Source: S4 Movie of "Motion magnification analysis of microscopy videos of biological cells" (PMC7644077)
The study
The authors build a video analysis tool based on Eulerian video magnification, which exaggerates small periodic movements at a frequency chosen by the user. They try it on a stretched gel, on fibroblasts on glass or in fibrin gel, and on cells on micropillars.

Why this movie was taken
It is a demonstration of the tool on live MDA-MB-231 cells (human breast adenocarcinoma) plated on an array of flexible micropillars, each 2 µm in diameter, which cells can pull on. Bright-field, 63x oil objective, 37°C, single grey panel, no fluorescent marker. The original (S3 Movie) was recorded at one frame per 10 s and plays 200 times faster than real time. Here motion at one chosen frequency is amplified with a factor of 20, so displacements are not true size; the method can also amplify noise and grey-level changes that are not movement. Many file frames are repeats (about 339 distinct of 1015). No clock or scale bar is printed.

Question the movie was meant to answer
With small motions amplified, do the pillars move, where in the field, in what direction, and does this change over time?

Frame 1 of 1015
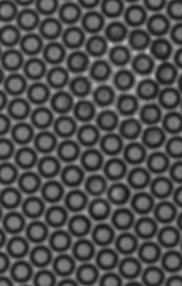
A breast cancer cell pulls on its surroundings through actin-myosin contraction, and here the ground beneath it is a bed of flexible posts that act as springs. In adherent cells generally, myosin II tenses actin bundles anchored at integrin adhesions. On pillars, that tension bends the tops, usually inward from the cell margin, and a top springs back when myosin relaxes or an adhesion lets go. MDA-MB-231 cells are motile and invasive, so their traction should shift as protrusions attach, pull and release. The experiment asks where such small pulls occur, in which direction, and whether they change, with one frequency exaggerated 20-fold.

At this moment most posts stand in a regular hexagonal array, which suggests little or no large bending there. A cell probably occupies the upper right region, where several tops are darker or unevenly shaded and the gaps between posts are unusually bright, as refraction through a thin, unlabelled cell body could produce. This is not the cell's starting state, however: the opening images (frames 1 to 29) are an out-of-sequence copy of a stretch recorded later. Two unevenly bright tops lower down, near the midline, may mark another contact or a cell process. No cell outline or nucleus can be traced, and uneven shading could also come from tilt, focus or debris. One frame cannot reveal force; the more regular posts elsewhere offer a provisional reference for later motion.

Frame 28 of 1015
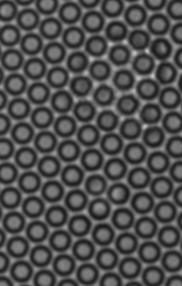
Over about 4.5 min, taking each file frame as one 10 s image, the suspected cell region in the upper right stays mechanically restless without building a common pull. Post tops there make small shifts and reversals in mixed directions, their shading and the bright gaps between them flicker, and the hexagonal order survives. Posts to the left and below hardly move, so stage motion cannot explain the activity and a cell over this patch becomes more plausible. Because this opening is a copied later stretch, it shows how the cell behaves once spread, not how it began.

Probably, actomyosin tension fluctuates locally at separate adhesions as motors engage and release, rather than the whole cell contracting together. The visible swing is mostly the amplified band, one cycle in about 10 frames; in the unamplified original the same trembling is several times smaller. A thin edge or membrane ruffling over the posts could also change the shading without bending them, so no force can be read from these shifts.

The two unevenly bright tops near the midline keep the same shading and position, which weakens my earlier suggestion of a cell process there; debris or a post defect now fits better.

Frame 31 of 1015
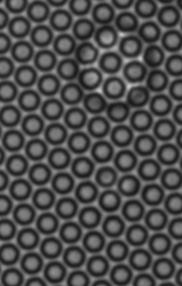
The recording proper begins here, with the cell compact and probably rounded, so the abrupt change from the previous images is a splice and not a cell event. The array, blank posts included, jumps by about half a post spacing because the copied later footage ends; no margin was drawn in.

The cell now appears as a nearly closed ring of about eight dark tops around tops up to a fifth brighter than blank posts, with bright gaps between them. A thick, rounded cell body acting as a small lens would gather light beneath its middle and deflect it from its sloping edge, and a recently plated cell that has not yet flattened would look like this. If the dark rings are the 2 µm post edges, it is only about 10 µm across.

The dark tops stay close to their lattice positions, with no inward convergence. Lensing or focus can shade a top without bending it, so the ring shows where the cell sits rather than how hard it pulls.

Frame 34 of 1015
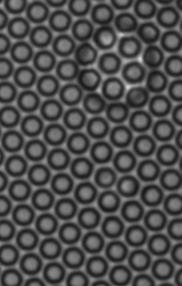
The cell keeps its compact, probably rounded form over about 30 s, and its left edge has probably changed contact with the posts beneath it. Two neighbouring tops on that side darken within about two frames, mostly on the half facing away from the cell, and stay dark. A top at the upper right also dims slightly. With them, the ring of shaded posts around the evenly lit interior becomes more complete, as expected if it follows the cell's sloping margin, where adhesions and actin-driven ruffling are usually concentrated.

The margin may be sliding or thickening over those tops, or adhesions there may be tilting them. Tilt is less well supported: the whole array, blank posts included, is drifting together, most likely as the stage settles, and against that drift the darkened tops show no inward pull and if anything sit slightly outward. Light bent by a rounded edge could shift their apparent centres that way, so this is not evidence of pushing.

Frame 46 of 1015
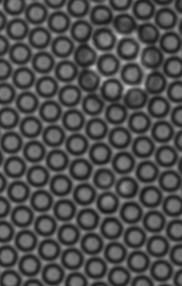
The cell stays compact but redistributes its edge along the margin over roughly 2 min. On the left side, the lower of the two shaded tops loses its remaining light inner half and becomes dark throughout, while the gap just inside it brightens. Along the lower side, two dim tops regain nearly even shading, and the darkest right-hand top pales. The ring of shaded posts is therefore more open below, while the left flank holds.

The edge has probably thinned or slipped off the lower tops while spreading or thickening over the left ones, as happens when actin-driven ruffling and adhesion turnover shift around a cell's border. Its rim looks more changeable than its interior, where most tops stay brighter than blank posts, as they would beneath a still-rounded body.

The array continues its common drift. Beyond that, the dark rim tops sit slightly outward on average, with no convergence toward the cell centre. Contact or cell thickness changes more clearly than traction, and lensing at the edge could produce that small outward offset.

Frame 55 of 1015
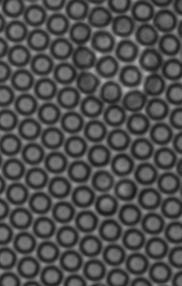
The cell now seems to be extending or loosening its upper margin, over about 90 s. Shading first deepens on a top at the upper left of the rim, then on tops one row farther out along the upper and upper-right sides, while the formerly darkest top just inside them lightens. The left and lower-right rim posts stay dark, so this looks like a local outward shift of the edge, probably by actin-driven ruffling or protrusion, rather than the whole cell moving.

By the end, the bright gaps inside the ring dim, and one interior top near the lower edge falls from brighter to duller than blank posts. Flattening of a rounded cell body would do this by weakening its lens-like refraction, although blank posts also lose a little contrast, so focus contributes.

The array shifts together again, with a brief jolt that moves blank posts equally, and most rim posts follow it with no inward offset. A lower-right top just outside the dark ring begins to lean toward the cell. Brief distortions of the left tops reverse between steps.

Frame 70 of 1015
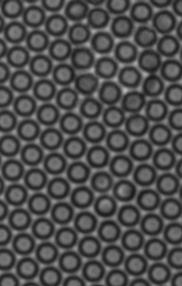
The cell's right margin is reworking its contacts over about 2.5 min, and one post beside it is pulled. The upper-right rim top that had lightened loses its pale centre again within a step or two and stays dark, while shading persists on the tops one row farther out. The shaded border there has therefore broadened, and my earlier reading of a simple outward shift was probably too strong.

At the lower-right margin, a top just outside the rim gradually dulls and leans toward the cell by about 0.1 µm. This slow lean is the same size in the unamplified original, so it is not made by the magnification. A protrusion has probably attached there and actomyosin is drawing on it. On the far-right rim, the outward half of one top brightens while the inward half stays dark, so contact is redistributed there.

The interior gaps end dimmer, consistent with the cell body flattening, though focus could contribute. Left rim tops flicker without a trend. The other rim posts show no matching inward shift, so this is a local tug rather than contraction of the whole cell.

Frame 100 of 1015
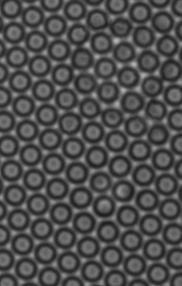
The cell now appears to be spreading and flattening, ending its compact, rounded phase. Over about 5 min its shaded rim moves outward in steps: a top beyond the lower-right margin darkens first, then one on the far right, then tops along the lower and lower-left sides, and finally one at the upper margin. Meanwhile several former rim tops, especially the lower one on the left and those at the lower right, regain paler, rounder faces. The bright interior tops fade to the level of blank posts, as expected when a rounded cell stops acting as a lens. Blank posts also lose contrast and gain central dots, so focus drift adds to the fading, but it cannot shade new posts one at a time.

Actin assembly is probably pushing thin protrusions out at different points in turn, with new adhesions possibly forming on the posts they reach.

Traction is local. The lower-right post that had leaned inward eases back to near its lattice position, and the next one out begins to lean slightly toward the cell, while the other newly shaded posts largely share the array's common motion. Pulling therefore seems to follow protrusion at particular posts rather than across the whole margin.

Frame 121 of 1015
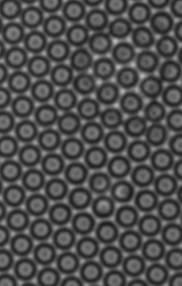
The cell holds its wider footprint over about 3.5 min, so the stepwise spreading has largely paused. The tops reached earlier at the upper, left and lower margins stay shaded, which suggests that those edges have stayed in place, perhaps stabilised by adhesions, rather than being brief ruffles that folded back.

The lower-right margin remains the most active. One top there ends duller than before, and its neighbours' outlines become lopsided and then rounder again from one recorded step to the next. Most of that rapid warping belongs to the amplified band, but beneath it an outer lower-right post slowly leans toward the cell, by roughly 0.1 µm, and the original shows the same lean. Actomyosin is probably drawing on a newly attached protrusion there.

Tops beneath the cell's interior stay round and evenly lit apart from small flickers. The array shifts slightly back and forth as a whole, blank posts included. The remaining rim posts lean in mixed directions and average close to zero, so the pull is confined to one corner of the cell.

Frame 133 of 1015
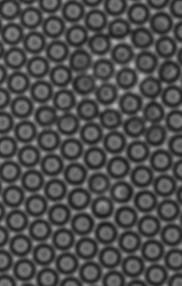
The cell keeps its widened footprint over about 2 min, and the activity spreads around its border. Besides the lower-right margin, two neighbouring tops at the lower-left edge now become unevenly shaded, with dark material seeming to bridge the gap between them. Late in the interval, a gap between two tops at the upper margin also darkens. Thin actin-driven ruffles or small protrusions reaching between posts would probably look like this, and the lower-left edge may be edging outward again.

At the lower right, outlines become skewed and partly round up again within a step or two, mostly from the amplified trembling. Underneath it, the outer post there leans steadily toward the cell by about 0.1 µm, so this protrusion is probably anchored and under tension. One of the newly shaded lower-left tops also shifts slightly inward. Interior tops stay rounder and more evenly lit, which supports a restless rim around a quieter cell body.

The whole array, blank posts included, shifts slightly together. Other rim posts lean in mixed directions, so the cell pulls at separate points rather than converging as a whole.

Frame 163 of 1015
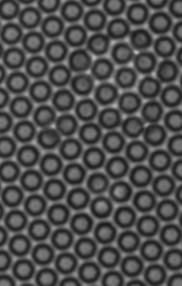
The cell sends a contact out beyond its lower-left edge over about 5 min and probably pulls on it. Shading first leaves the inner of the two tops noted there and strengthens on the outer one. It then reaches the next top beyond, strongest on its cell-facing side, with a bright gap just behind it. As the contact arrives, that outlying post leans toward the cell by about 0.15 µm and stays there, while the outer lower-right post reaches its largest inward lean, also about 0.15 µm. Both leans appear in the unamplified original, and the lower-left post is hardly darker overall than blank posts, so shading alone is a weak explanation.

This fits thin protrusions gripping single posts and drawing them in. In other cells, myosin IIA at the base of a filopodium pulls on the adhesion at its tip (PMC6689027); whether myosin does so here is not reported.

Near the upper-right margin, another top darkens about midway through, remains dark and shifts slightly inward, so the cell is reinforcing opposite borders. The dark bridge between upper-margin tops only flickers.

A sudden refocus just before the end makes every post crisper and removes the central dots of blank posts, which accounts for part of the rounding up at the lower right.

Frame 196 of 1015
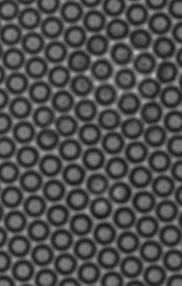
The cell keeps its wider footprint over roughly 5.5 min, but its left border loosens while its lower contacts stay under tension. On the left flank, the lower rim top lightens first. The upper one, dark for most of the movie, then gradually regains a paler face. The edge there has probably thinned or partly slipped away through adhesion turnover, while the far-right tops stay dark and a top at the upper margin dulls late, perhaps from a thin protrusion or ruffle.

At the lower left, the outlying top brightens, darkens and brightens again before ending partly shaded, yet the post keeps leaning toward the cell by more than 0.1 µm throughout. The flicker therefore looks like changes in a process that stays attached, rather than repeated loss of contact. The outer lower-right post, in contrast, eases more than halfway back toward its rest position, as if tension there were being released.

Central dots begin to return on the posts, so focus drift adds to the flicker. Other rim posts show only small, mixed leans, so the two lower contacts are local pulls and not part of a contraction of the whole cell.

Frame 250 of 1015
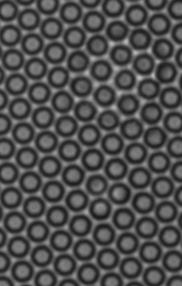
The cell's activity shifts toward its right side over about 9 min, while it lets go of the lower-left contact. The shaded top there fades during roughly the first 4 min and then stays as clear as blank posts, and the post returns to its rest position at the same time. Loss of shading and recovery of the lean together fit a thin, tensed process that detached or withdrew, and fit drifting debris less well. Because clean-looking posts separate it from the main ring, it was a local process and not an advance of the whole edge.

Meanwhile, a far-right rim top becomes unevenly shaded and stays so, a lower-margin top dulls, and in the last minute or two a top farther out at the lower right darkens. Actin-driven protrusion could be renewing the edge there, although that last change is too recent to call settled spreading. At the upper margin, one top darkens as its inner neighbour lightens.

The outer lower-right post also comes to rest. The remaining rim posts warp and recover with small, mixed leans, some slightly outward, so with the lower contacts released the cell shows no strong pull.

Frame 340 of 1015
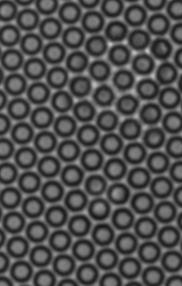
The cell keeps its overall footprint for about 15 min, while its right border keeps trading contact between neighbouring posts. The far-right top that was darkest lightens within roughly the first 2.5 min and keeps a paler outer half, whereas the top just above it ends darker and unevenly shaded. At the lower right, the newly shaded outer top clears by midway, darkens again late and ends partly dull. The edge there is probably ruffling out and folding back, so the renewed spreading I suggested has not settled.

At the upper margin, one top ends duller, and the left flank regains uneven shading on one outer top, perhaps from thin actin-driven protrusions.

A rim top along the lower side repeatedly becomes notched on its right and rounds up again. Brief tugs by actomyosin could contribute, but amplified grey-level changes fit equally well. Slow leans are small and mixed: the dull upper-margin top creeps slightly inward, while a far-right and an upper-right top sit slightly outward. The cell shows no strong pull in this stretch.

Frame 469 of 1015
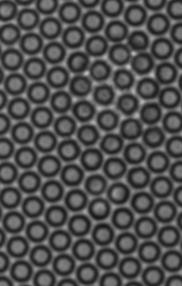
The cell draws in its far-right border over about 21 min, and several posts lean toward it as it does. The darkest far-right top clears within roughly the first 7 to 10 min, the next one down follows by about midway, and both stay pale. One row inward, tops darken, so the edge has probably peeled off the outer posts as adhesions let go and gathered over the inner ones. Past midway, the dark upper-margin post is drawn inward by about 0.1 to 0.15 µm from its earlier position, then clears and eases partly back: a pull followed by release. Its dark upper-right neighbour is meanwhile moving steadily inward, and an upper-left rim post steps inward and stays.

Briefly, after midway, shading also appears on scattered outlying tops. Those below the cell lean upward, and those on either flank also lean inward toward its axis, by about 0.15 µm, before returning to rest as they clear. Floating debris should not bend posts this way, so thin adhesive processes fit better. Two posts near the far upper-left corner lean away from the cell, so something beyond the field may pull there.

The leans have the same size in the original. Actomyosin is the likely motor, though uneven shading can shift an apparent centre a little.

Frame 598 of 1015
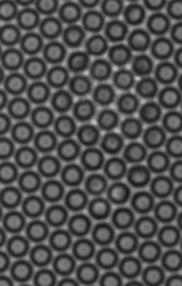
The cell draws in its upper-right margin by about one post row over roughly 21 min, with a clear pull and release. The darkest top there is drawn toward the cell over the first 5 min, reaching about 0.15 µm from rest. It then clears and eases back to rest within a few minutes, and stays pale and still. This is what an adhesion under actomyosin tension would do on letting go.

The load then appears to pass inward. Two tops one row in develop duller faces, the bright gap moves inside them, and both shift toward the cell interior, one by about 0.1 µm, while their clear neighbours do not move. The slow shifts are unamplified and the same in the original, although edge shading may add to them.

Along the lower side, two rim tops darken and one to their right lightens, so contact is redistributed there. A top far out at the lower right darkens in the last 6 min or so and leans nearly 0.2 µm toward the cell, as if a long, thin process had gripped it. Posts beneath the left flank lean toward the cell while shading wanders over them, then recover. Adhesive processes fit this better than debris.

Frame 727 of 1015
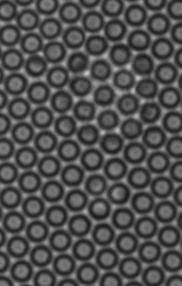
The cell withdraws its far lower-right extension over about 21 min, one post at a time, pulling as it goes. The outer top stays dark and leans more than 0.1 µm toward the cell at first, slackens and pulls again, then clears after about midway and springs back to rest. The next top toward the cell leans in slightly and clears a few minutes later, and the outer lower-right post, farther in, makes its own brief inward lean of about 0.15 µm and recovers. This order fits a thin, attached process folding back under tension, probably as adhesions release and actomyosin draws it in.

The upper-right tops stay dark. The post that had begun to lean inward there peaks early and then slackens slightly, but it remains about 0.1 µm inward at the end, and the same lean is present in the original. This is the first pull at the main margin to last for many minutes. Its neighbour leans inward only for a while.

Left-side tops become mottled and squarer late on, perhaps from ruffling or thickening above them, though amplified grey-level changes would also distort them. Beyond the upper-left flank, a dark patch moves between outlying tops; one post under it leans upward rather than toward the cell, so its source is unclear.

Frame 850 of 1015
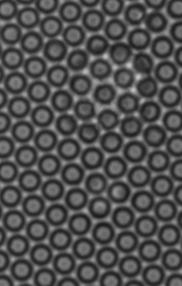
The cell shifts some contacts toward its upper border over about 20 min, giving up ground below while keeping its right-hand pull. The dark lower-margin top stays shaded for at least the first 7 min, then clears and remains clear, so the edge has probably thinned or peeled away as adhesions there released. In the last 7 min or so, two upper-margin tops dull and another darkens at the upper left, as a thin actin-driven protrusion or ruffle would produce.

The darkest upper-right tops persist throughout. One of them keeps its inward lean of just under 0.1 µm, and a lower-right rim post now holds a smaller one, so the right margin seems anchored and under modest tension while contacts elsewhere change. These leans are in the original too.

A top farther out beyond the upper-right margin darkens late and leans by nearly 0.2 µm, up and along the margin rather than toward the cell centre. A living process, from this cell or a neighbour, explains the bending better than drifting debris. The dark patch beyond the left flank clears early. At the lower right, shading comes and goes without settling.

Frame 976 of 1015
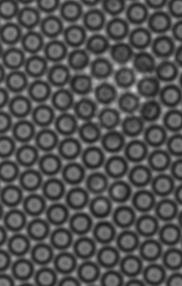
The cell keeps its right-hand contacts over about 21 min, while the upper extension I suggested fails to settle, so a shift toward that border was too strong a reading. The upper-left top clears within roughly 3.5 min, apart from brief dulling nearby, whereas a top at the upper right of the rim darkens after midway and stays dark. On the right flank, one top pales as the next one down becomes darker at its centre. A lower-margin top dulls again in the last 7 min or so. Local ruffling and adhesion turnover probably keep trading contact between neighbouring posts.

Beyond the upper-right margin, a contact passes from post to post toward the cell: the outlying top clears, the one below darkens and clears, then the far-right rim top becomes unevenly shaded. Each post bends by about 0.15 to 0.2 µm while the contact is on it, up and leftward, and the first two return to rest as it leaves. A process that grips and releases posts in turn fits this well; drifting debris does not.

At the upper left of the rim, a post is drawn inward by about 0.15 µm and lets go within roughly 15 min. The upper-right post that held an inward lean keeps most of it until late. Tension therefore persists at a few contacts, without convergence of the whole rim.

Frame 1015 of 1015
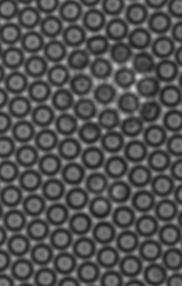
The cell ends the movie with its ring of contacts largely intact, giving up two marginal ones over about 6.5 min. The far-right top has an unusually broad, dark rim at two separate moments, then clears by midway and stays evenly lit. A post cannot widen like this by bending, so material over it contributes to those moments. Yet the post still leans upward for much of this time, even when it looks clear, so a process probably held it. The lower-margin top that had dulled also clears, probably as a thin edge slips away or adhesions there turn over.

The dark upper-right and right rim tops persist and flicker in outline. The inward lean of the upper-right post has largely slackened by the end. Far below the cell, shading appears on one top and then settles on its neighbour; its source cannot be told.

Overall, posts at the cell and at its outlying contacts move, while blank posts hold still after the shared sway is removed. The fast, amplified trembling is mixed in direction and not synchronous. The slower, unamplified leans include repeated pulls toward the cell of about 0.1 to 0.2 µm that end as contacts clear, and one that lasted much longer. Actomyosin is their likely cause; a contraction of the whole rim toward its centre is not seen.

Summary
Adherent cells grip posts through integrins, and actomyosin tension bends them like springs. Here a small breast cancer cell, inferred from shaded posts around bright gaps, spreads, remodels its edge and tugs on single posts without clear migration. Frames 1 to 29 are an exact copy of frames 335 to 363, so the recording really starts at frame 31; the jump there is a splice, not a retreat. It lasts about 2.7 h if each file frame is one 10 s image.

The cell begins compact and probably rounded, with about eight dark rim posts around a bright centre. It flattens and spreads post by post between about frames 55 and 110, doubling the shaded posts, while the stage drifts and focus softens. Outlying contacts at the lower right and lower left are pulled and released between about frames 100 and 220. The far-right and upper-right borders draw in between about frames 340 and 550, and a far lower-right process folds back by about frame 680. Later contacts come and go along the upper and right margins. Local actin protrusion, adhesion turnover and actomyosin pulling probably drive this; no molecule was labelled.

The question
Yes, the pillars move, mainly under and around the cell toward the upper right. The amplified motion has a cycle of about 10 frames (about 100 s). After the shared sway of the array is removed, cell posts tremble several times more than blank posts, in mixed directions and out of step with one another; most of its visible size comes from the amplification.

Slower leans are not amplified and match the unamplified original. Several point toward the cell, by about 0.1 to 0.2 µm if the dark ring is the 2 µm post edge, and most end as the post's shading clears. Clear cases are the lower-left and lower-right contacts (frames 139 to 219), the upper and upper-right rim posts (frames 400 to 530) and a far lower-right post (frames 561 to 667). One upper-right post stays inward from about frame 550 to 950. Other posts lean along the margin or away, so the whole rim never converges. Activity therefore changes in place and time. Uneven shading can bias a post's apparent centre slightly, and without post stiffness no force can be read.

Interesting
1. Single posts are drawn in, then recover as their shading clears (frames 400 to 550). The cell may load adhesions one at a time and lose them under tension. Fairly sure of the pattern, unsure of the cause. Test: image labelled paxillin and myosin II alongside unamplified post tracking, with and without blebbistatin.

2. Outlying posts beyond the ring bend when a dark patch is on them and recover when it leaves (frames 139 to 219, 419 to 453, 561 to 667, 813 to 1015). Debris should not do this, so thin adhesive processes are likelier; some upper posts bend away from the cell, perhaps toward a neighbour out of view. In other cells, myosin IIA at the filopodium base supplies such pulls (PMC6689027). Fairly sure of the bending, unsure whose process it is. Test: membrane dye, a wider field, and cell-free arrays as controls.

3. The early bright centre and dark ring fade as shaded posts spread outward (frames 31 to 110). A rounded cell acting as a lens and then flattening would explain it, though focus drifts as well. Moderately sure. Test: z-stacks of a membrane-labelled cell from plating onward.

